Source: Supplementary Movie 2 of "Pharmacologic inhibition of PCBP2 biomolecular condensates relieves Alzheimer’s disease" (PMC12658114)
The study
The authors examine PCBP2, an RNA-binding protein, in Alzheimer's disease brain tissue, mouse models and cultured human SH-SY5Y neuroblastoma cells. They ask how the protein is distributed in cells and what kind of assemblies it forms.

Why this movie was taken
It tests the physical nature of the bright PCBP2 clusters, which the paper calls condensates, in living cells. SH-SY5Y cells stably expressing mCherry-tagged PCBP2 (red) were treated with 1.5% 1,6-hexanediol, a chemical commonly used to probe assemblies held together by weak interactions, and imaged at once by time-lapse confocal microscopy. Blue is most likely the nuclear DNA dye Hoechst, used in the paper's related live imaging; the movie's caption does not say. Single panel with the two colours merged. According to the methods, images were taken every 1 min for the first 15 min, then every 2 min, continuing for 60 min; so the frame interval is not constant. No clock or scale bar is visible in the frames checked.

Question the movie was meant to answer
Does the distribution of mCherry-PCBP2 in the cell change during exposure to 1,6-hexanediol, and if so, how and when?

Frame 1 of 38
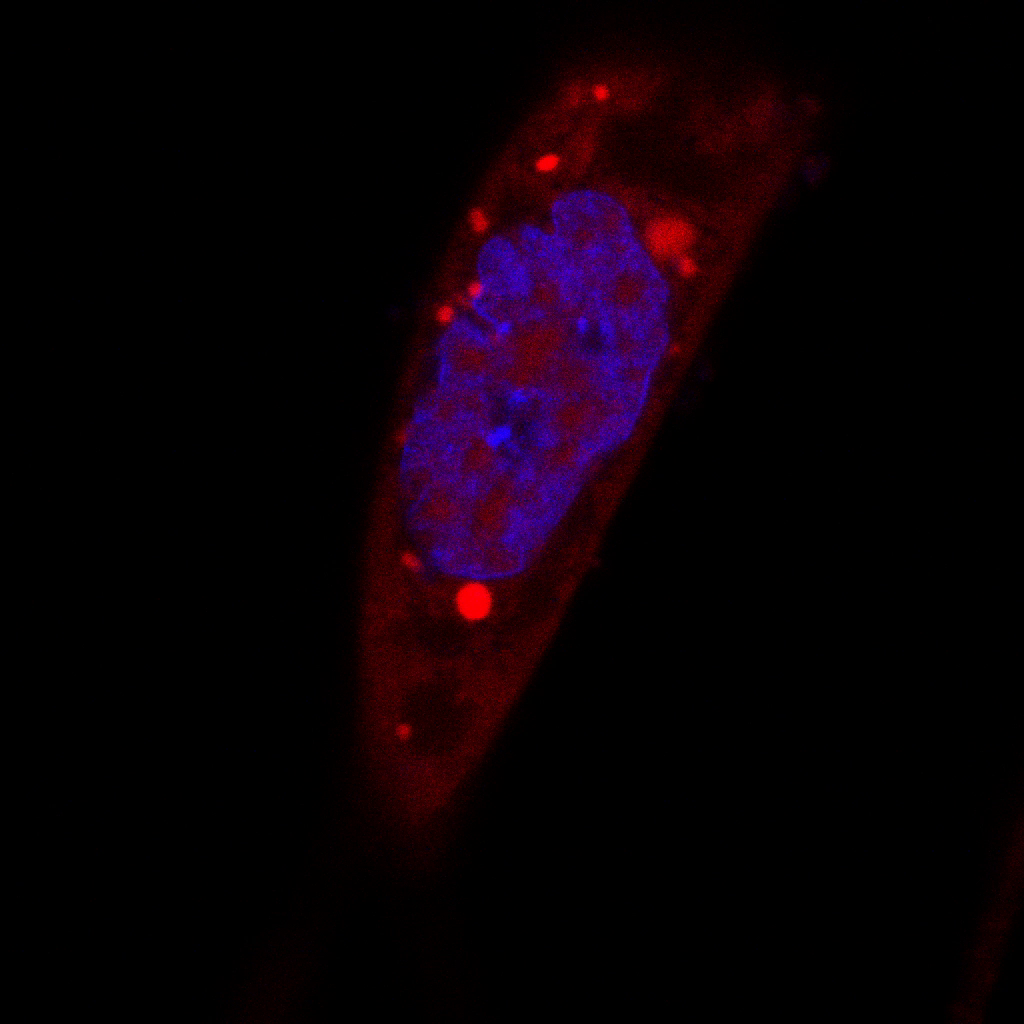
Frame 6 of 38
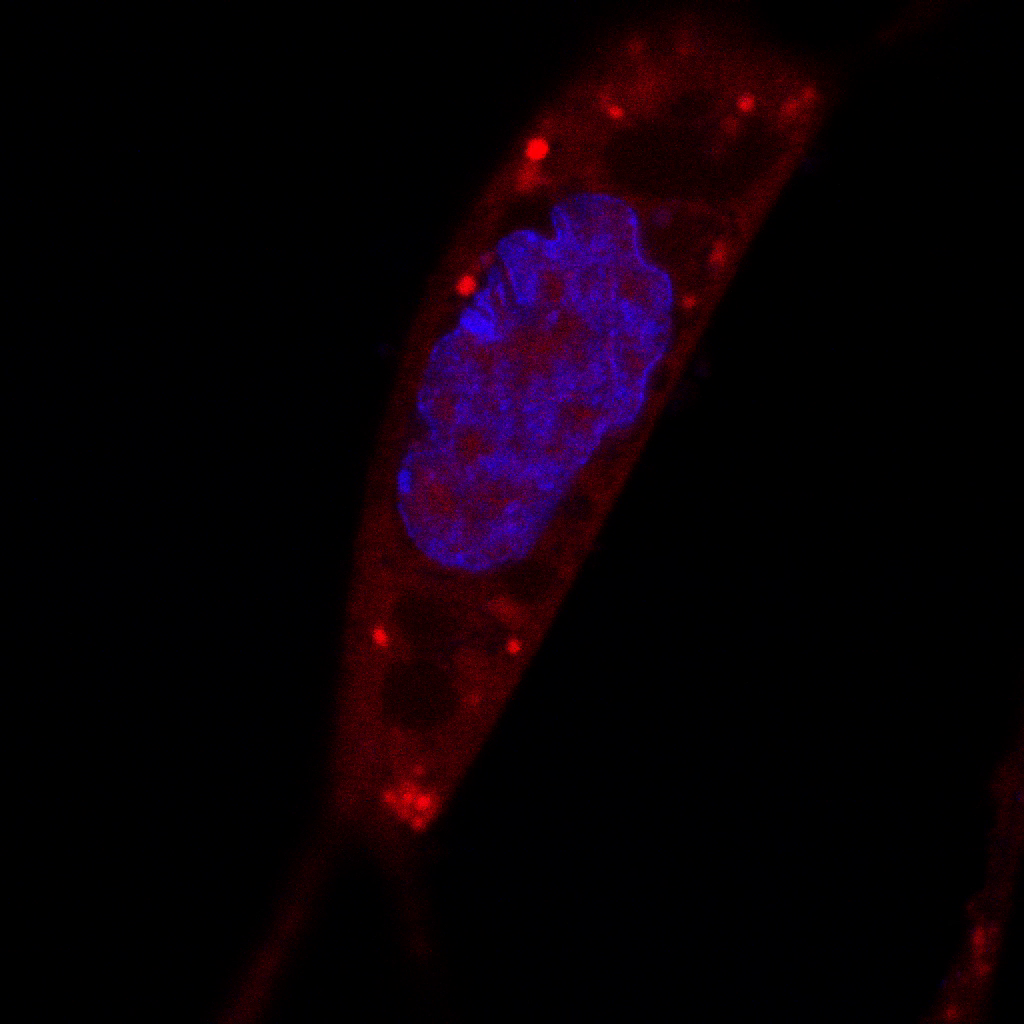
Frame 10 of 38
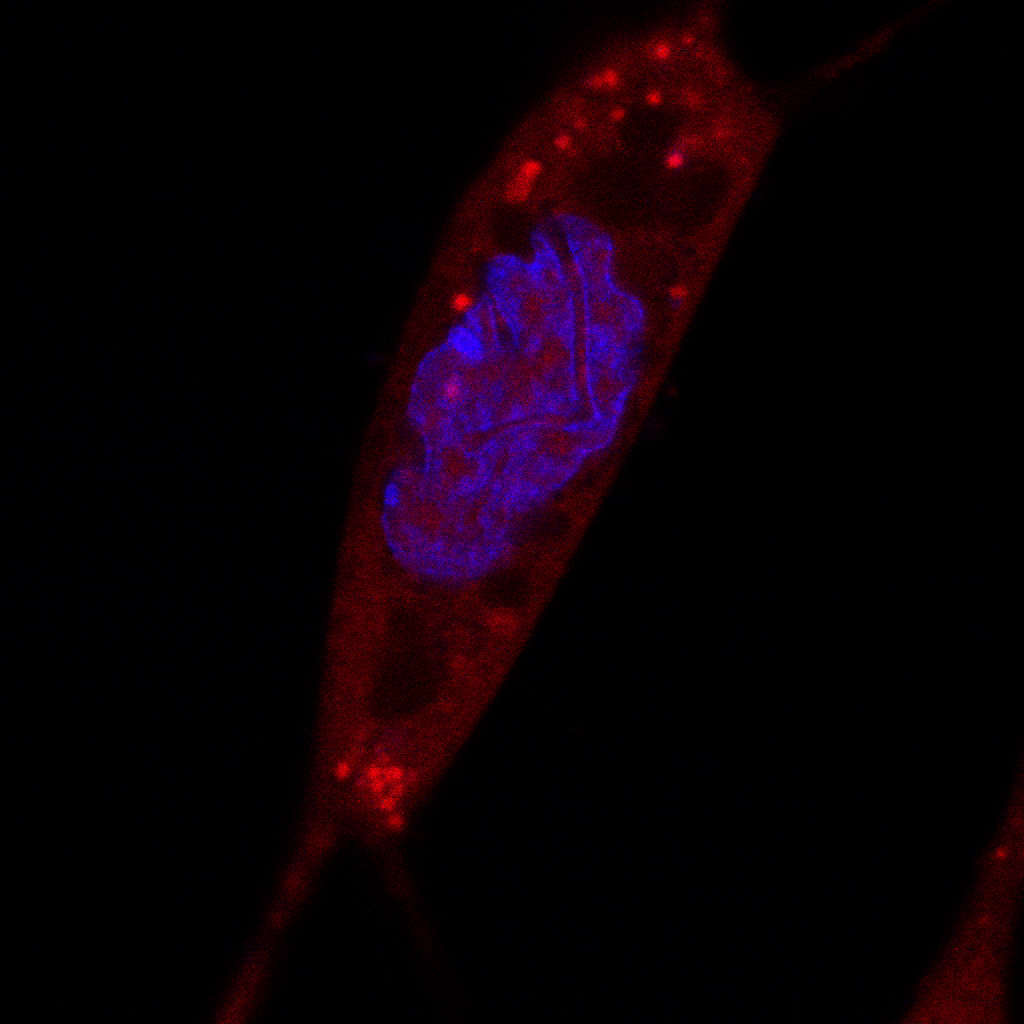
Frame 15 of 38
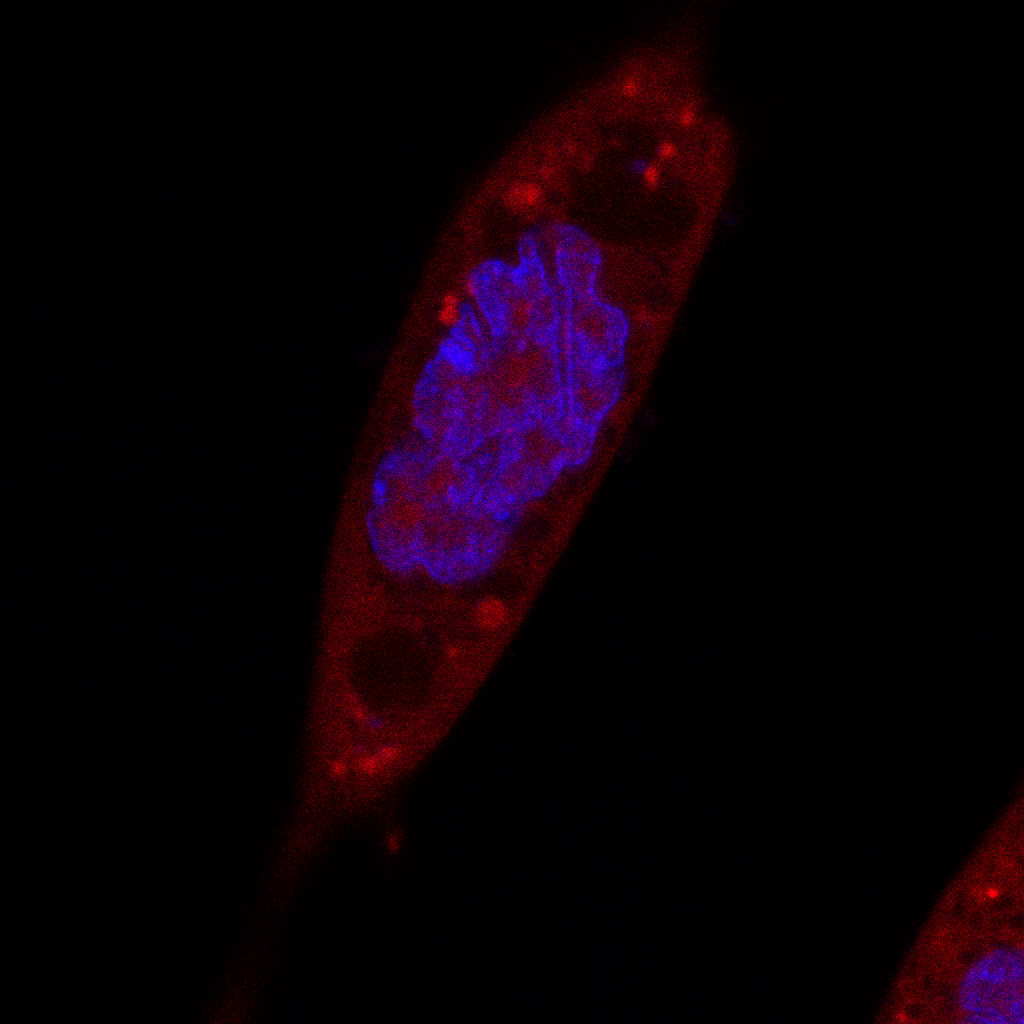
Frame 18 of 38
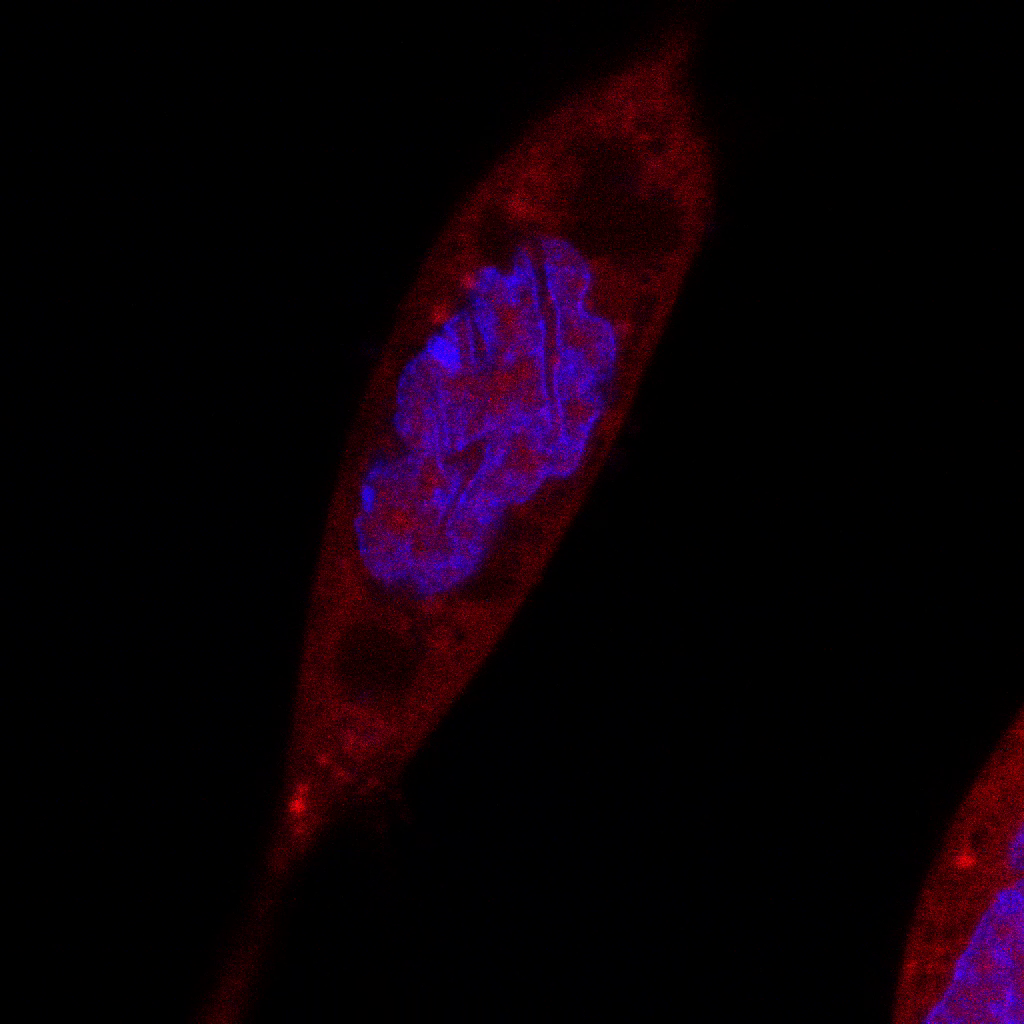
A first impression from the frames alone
A dim PCBP2 body stays where the largest cluster was last seen, and a bright cluster reappears near the same nuclear pole. Seen: the largest cluster turns oval in frame 3 and is missing in frame 4, but a small punctum stays next to its last position in frames 4-6. A dim, rounded PCBP2 body occupies almost the same place from about frame 8 to frame 16. In frame 17 an intense, smaller cluster appears at the same nuclear pole and is gone by frame 18. Inference: the original cluster, or a remnant of it, may have stayed out of plane or at lower PCBP2 content. The notes treated the loss and the frame 17 cluster as separate events. If they are one body, the most striking early loss was not full dissolution.

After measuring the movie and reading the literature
Dim PCBP2 patch remains where bright cluster vanished
In one cell treated with hexanediol, one of the two largest bright PCBP2 clusters gave way to a dimmer PCBP2-rich body that stayed at its last position for at least 13 minutes, but a single optical slice cannot tell whether the cluster partly dissolved, left the focal plane or uncovered a separate dim body.

The deciding tests cannot be run on this movie: no z-stack, no unsaturated signal, no marked material and no vehicle-control movie of a cluster this large. What follows is one event in one cell.

The site of the lost cluster does not return to plain cytoplasm. The largest compact cluster shifts and turns oval in frame 3, and in frame 4 its bright signal is gone. A dim body lies there instead, with 83% of its mask inside the former oval and a similar long axis. It stays 1.8-2.4 times its surroundings through frame 16, is among the strongest blobs of its scale, and was not there in the imaged plane in frames 1-2. The first reader saw it from about frame 8; it starts in frame 4.

Two parts of the finding fail. The punctum was already beside the oval in frame 3. The bright frame 17 cluster is not the dim body, because both are visible about 2 um apart. Whether it is the original bright cluster back in view is undecided: pole-relative position agrees, whole-nucleus registration does not.

It is not a rule. The other of the two largest clusters vanishes between frames 5 and 6 and its site falls to 0.72 of its surroundings; of 15 other listed losses, one left a site at 1.8 or more. Movie 1, with no hexanediol stated, shows a persistent dim body beside bright clusters at 3.3-4.0 times cytoplasm and an abruptly brightening spot. Neither feature therefore needs the drug, although Movie 1 lost none of its bright clusters in 221 cluster-frames.

I still slightly prefer partial loss of PCBP2 in place (about 40%). A simulated sphere grazed by the plane would mostly look narrower and would hold this brightness over only 0.2-0.4 um of height. But the optics are assumed, the frame 4 width fits the simulation, and the body changes at a focus step. Leaving the plane and a separate dim body are each about 28%.

The paper says larger condensates visibly dissolved within 15 min. Its 15 min panel shows a small red body at this site, unremarked, and reviewers raised residual structures. Re-aggregation in prolonged 1.5% hexanediol is known. Seven searches found no description of this bright-to-dim replacement; that is a limited search.

Conclusion: complete dissolution of this cluster in one minute is not shown, and neither is a resistant remnant.

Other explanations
1. The original cluster left the plane and the dim body is its edge or haze, about 28%. For: cluster shift and focus step at frames 2-3 (match 0.75); frame 4 width fits the simulation; a bright cluster at the same pole in frame 17. Against: nuclear match 0.88 at the loss; width and brightness hold for 13 frames.
2. A separate dim PCBP2-rich body touching the cluster came into view, about 28%. For: Movie 1 holds a persistent dim body beside bright clusters without stated hexanediol; the site was plain cytoplasm in frames 1-2 and a focus step followed. Against: overlap and shared axis with the oval.
3. Noise or bleaching, about 4%. Against: top 0.5% of cytoplasm pixels; cytoplasmic median steady at 45-55.
4. For the frame 17 cluster only: reassembly during prolonged hexanediol, about 20%. For: PMC8369800 reports re-aggregation at 10-30 min in 1.5%. Against: seen in one frame only, and a spot brightens abruptly in Movie 1 without stated hexanediol. The remainder, about 15%, is lateral arrival or another cause.

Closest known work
NEAREST: PMC12658114 (source, opened): same cell; reports dissolution of larger condensates and shows the dim body unremarked in Fig. 1h. What is left as new is only the tracked, one-event description of a dim body replacing one cluster.
PMC8369800 (opened): 1.5% hexanediol reduces puncta at 2-5 min, re-aggregation at 10-30 min. Same dose and time scale; nuclear bodies mostly in fixed mouse ES cells, plus live paraspeckles; population counts, no single-body tracking in the passages read.
PMC7939456 (opened): cytoplasmic GFP-MxA condensates disassemble in under 1 min, nuclear Mx1 bodies in 4-10 min at 3-5%. Same idea that bodies differ in speed; no dim residue in the passages read.
PMC4522596 (opened): hexanediol dissolves non-amyloid assemblies in yeast, amyloid ones remain; compares different assemblies.
PMC9758202 (opened): hexanediol probes interaction chemistry and does not establish phase separation.
PMC7898662, PMC12084347: search entries only, not opened.

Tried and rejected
- Small punctum as remnant: rejected, already present in frame 3.
- Dim body and frame 17 cluster as one body: rejected, both in frame 17.
- Large clusters leave a dim body as a rule: not supported, 1 of 2; the other site falls to 0.72 (also).
- Smaller bright objects: 1 of 15 listed losses at 1.8 or more.
- Pre-existing dim body at the later site: none in frames 1-2 in the imaged plane.
- Edge-width comparison: noisy, and clipping sharpens the bright edge; not used.
- Faint spot at the frame 17 site in frames 18-20 (about 92-98 grey levels; 1.33 times surroundings in frame 18): too near cytoplasm and nucleus to interpret.
- First Movie 1 ratio (1.1-1.9): off centre, replaced by 3.3-4.0; light from the adjoining bright clusters may raise this.

